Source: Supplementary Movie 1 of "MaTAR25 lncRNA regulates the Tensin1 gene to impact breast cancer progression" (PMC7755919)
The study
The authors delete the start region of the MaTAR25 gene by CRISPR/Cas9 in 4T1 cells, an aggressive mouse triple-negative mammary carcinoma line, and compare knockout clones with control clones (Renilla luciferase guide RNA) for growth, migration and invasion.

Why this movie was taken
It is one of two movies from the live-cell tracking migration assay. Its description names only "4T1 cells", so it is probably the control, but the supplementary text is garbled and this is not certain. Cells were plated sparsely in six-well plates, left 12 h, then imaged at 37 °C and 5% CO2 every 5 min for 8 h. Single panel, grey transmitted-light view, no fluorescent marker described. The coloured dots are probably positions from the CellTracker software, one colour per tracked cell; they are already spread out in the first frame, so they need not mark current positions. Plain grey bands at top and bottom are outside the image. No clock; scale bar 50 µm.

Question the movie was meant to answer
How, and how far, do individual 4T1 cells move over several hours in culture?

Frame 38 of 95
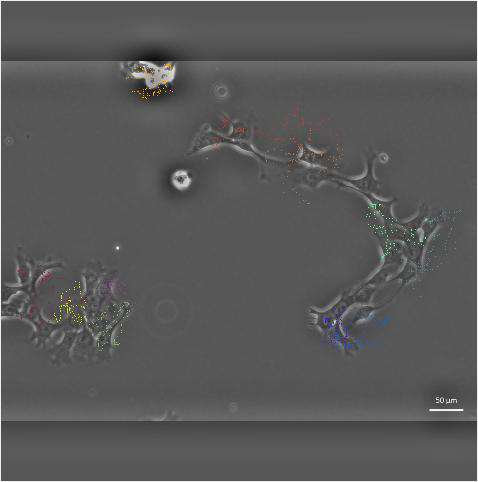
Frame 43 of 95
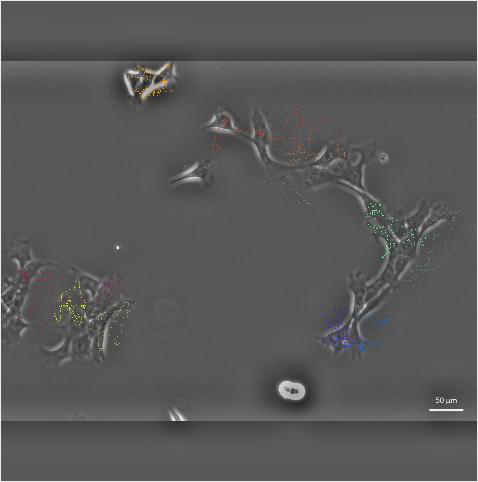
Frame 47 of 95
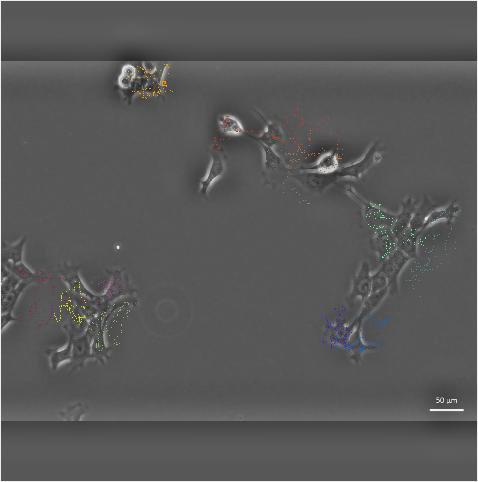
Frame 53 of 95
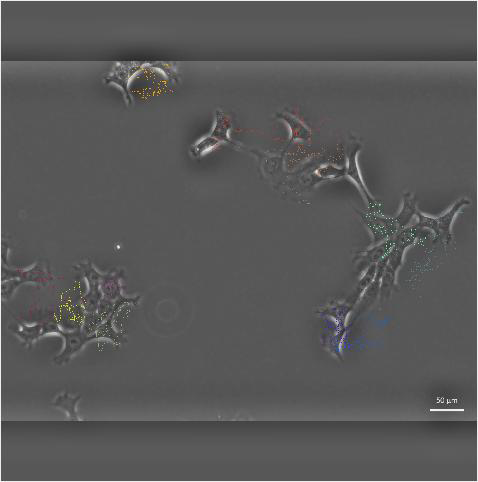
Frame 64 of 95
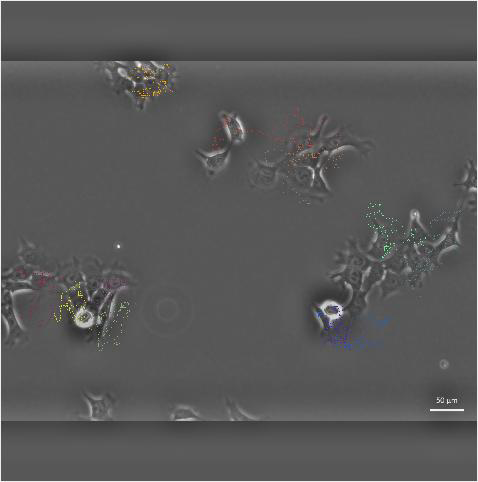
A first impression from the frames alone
A long-stationary small round body disappears after a cell arm touches it, possibly picked up or engulfed. Seen: a small round body with a dark centre, smaller than a rounded 4T1 cell, stays in one place from frame 1 while mid-chain arms come near it (about frames 14-19 and 38-43). In frame 49 an arm tip lies on it. By frame 52 it is gone, the arm has drawn back, and in frame 57 a bright granule lies inside the cell there. Established: epithelial and carcinoma cells can take up apoptotic bodies and debris. Inference: the cell may have detached, carried or engulfed the body after repeated probing. Washing away at that moment is the main alternative. The notes did not discuss this body.

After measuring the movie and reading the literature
Cell arm tugs a loose speck, probably drops it
In one event, a small round body that had stayed put for 45 frames shifted about 10 µm towards a cancer cell as the cell's arm met it, and then disappeared, more likely dropped than eaten, though the drop itself was not caught on film.

What is not shown comes first. There is no marker for death or membrane, the body cannot be resolved in frames 48-50, and stage jitter could not be measured independently. So the fate of the body is inferred.

In movie 1 one small round body rests on open plastic beside a chain of 4T1 cells. It stays within a few pixels through frames 1-45, including one earlier touch by a cell arm. The first reader saw it gone after an arm reached it, and suspected pick-up or engulfment.

The body in fact moves before vanishing. As the arm's thin edge meets it, it steps 5 pixels, then 2 more, towards the cell: about 10 µm by frame 47. None of 34 earlier steps exceeded 1 pixel in that direction. A bright spot then sits on the arm in 48-49, and a streak in 50. In frame 51 a free ring of the same size lies beyond the arm tip; in 52 it is gone. The most economical reading is one pull and one release. But the ring's match score, 0.83, barely beats passing bodies at 0.82, and a chance passer-by so near is expected in 1.3-8.3% of sham trials, depending on threshold.

The granule of frame 57 is unrelated. It starts at the end of the gap around two new daughter cells and opens into a cleft. No swelling of the body's size was recognised in the arm afterwards, which argues against whole uptake but not against a collapsed body.

Movie 2, listed as knockout KO2, gives three followed bodies with three different outcomes. One leaves one cell's edge, appears on a neighbour's arm tip, and then rests on open plastic to the end. One is drawn against a cell and lost from view. One rests for over 20 frames and goes without visible contact. Chance passers-by are commoner there, 3.4-14.5%. So contact need not mean uptake, and disappearance need not mean contact. No clone comparison is possible.

The paper reports only migration distance for this assay, in Fig. 2c and Supplementary Fig. 2d. Dragging of dead cells by astrocyte processes is the nearest published case, with macrophage lifting of bacteria and bead transport on fibroblasts behind it. Seen: contact and a short cell-ward shift, once. Inferred: pulling and release. Not supported: engulfment. This is ordinary and of low interest.

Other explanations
(1) Engulfed in 48-50, the frame 51 ring being a passer-by (about 18%). For: the body flattens and is lost on the arm; 1 movie 2 body, (300,224), frames 30-50, ends against a cell at (282,232) in 51 and is lost as the cells round. Against: no vacuole seen, granule unrelated. Small or collapsed uptake cannot be excluded.
(2) Came loose by itself beside the arm (about 13%). For: 1 movie 2 body at (37,188) stays from frame 9 to 32, shifts about 6 px by 33 and is gone in 35, with no visible cell contact. Against: direction and timing here match the arm.
(3) Carried on the surface, hidden by the cell (about 4%): untestable here.
(4) Artefact of repeated frames or jitter: repeats do not fall between 45 and 51, and the cell-ward step exceeds earlier x steps; stage jitter itself was not measured.

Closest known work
Nearest: PMC3312890 (passages opened): astrocyte processes adhere to dead cells in time-lapse and drag them to the cell body, where engulfment is shown by confocal and electron microscopy. Same: a process attaches to a loose body and moves it inward. Different: astrocytes and proven dead cells; here a carcinoma line, a body of unknown kind and an unseen outcome. What is left as new is only the cell type and the possible release.
PMC3791455 (passages opened): macrophages lift bacteria with a lamellipodium pushed under them, then engulf them. PMC5299216 (passages opened): 1 µm coated beads move rearward on fibroblast lamellipodia. PMC3022573 and PMC5712531 (openings seen only): epithelial clearance of dead cells. My searches found no 4T1 report, which is weak evidence of absence.

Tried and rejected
Frame 57 granule as the ingested body: rejected. Stage correction from a speck: failed twice. Frame 51 identity by template: not decisive. My first drifter estimate (about 1%) was too favourable: it is 1.3-8.3% by threshold. Even-ring search for the body inside the cell after 51: the hits after 51 lie on cell edges and the daughter cleft; a collapsed body would be missed. Control versus knockout: too few events.

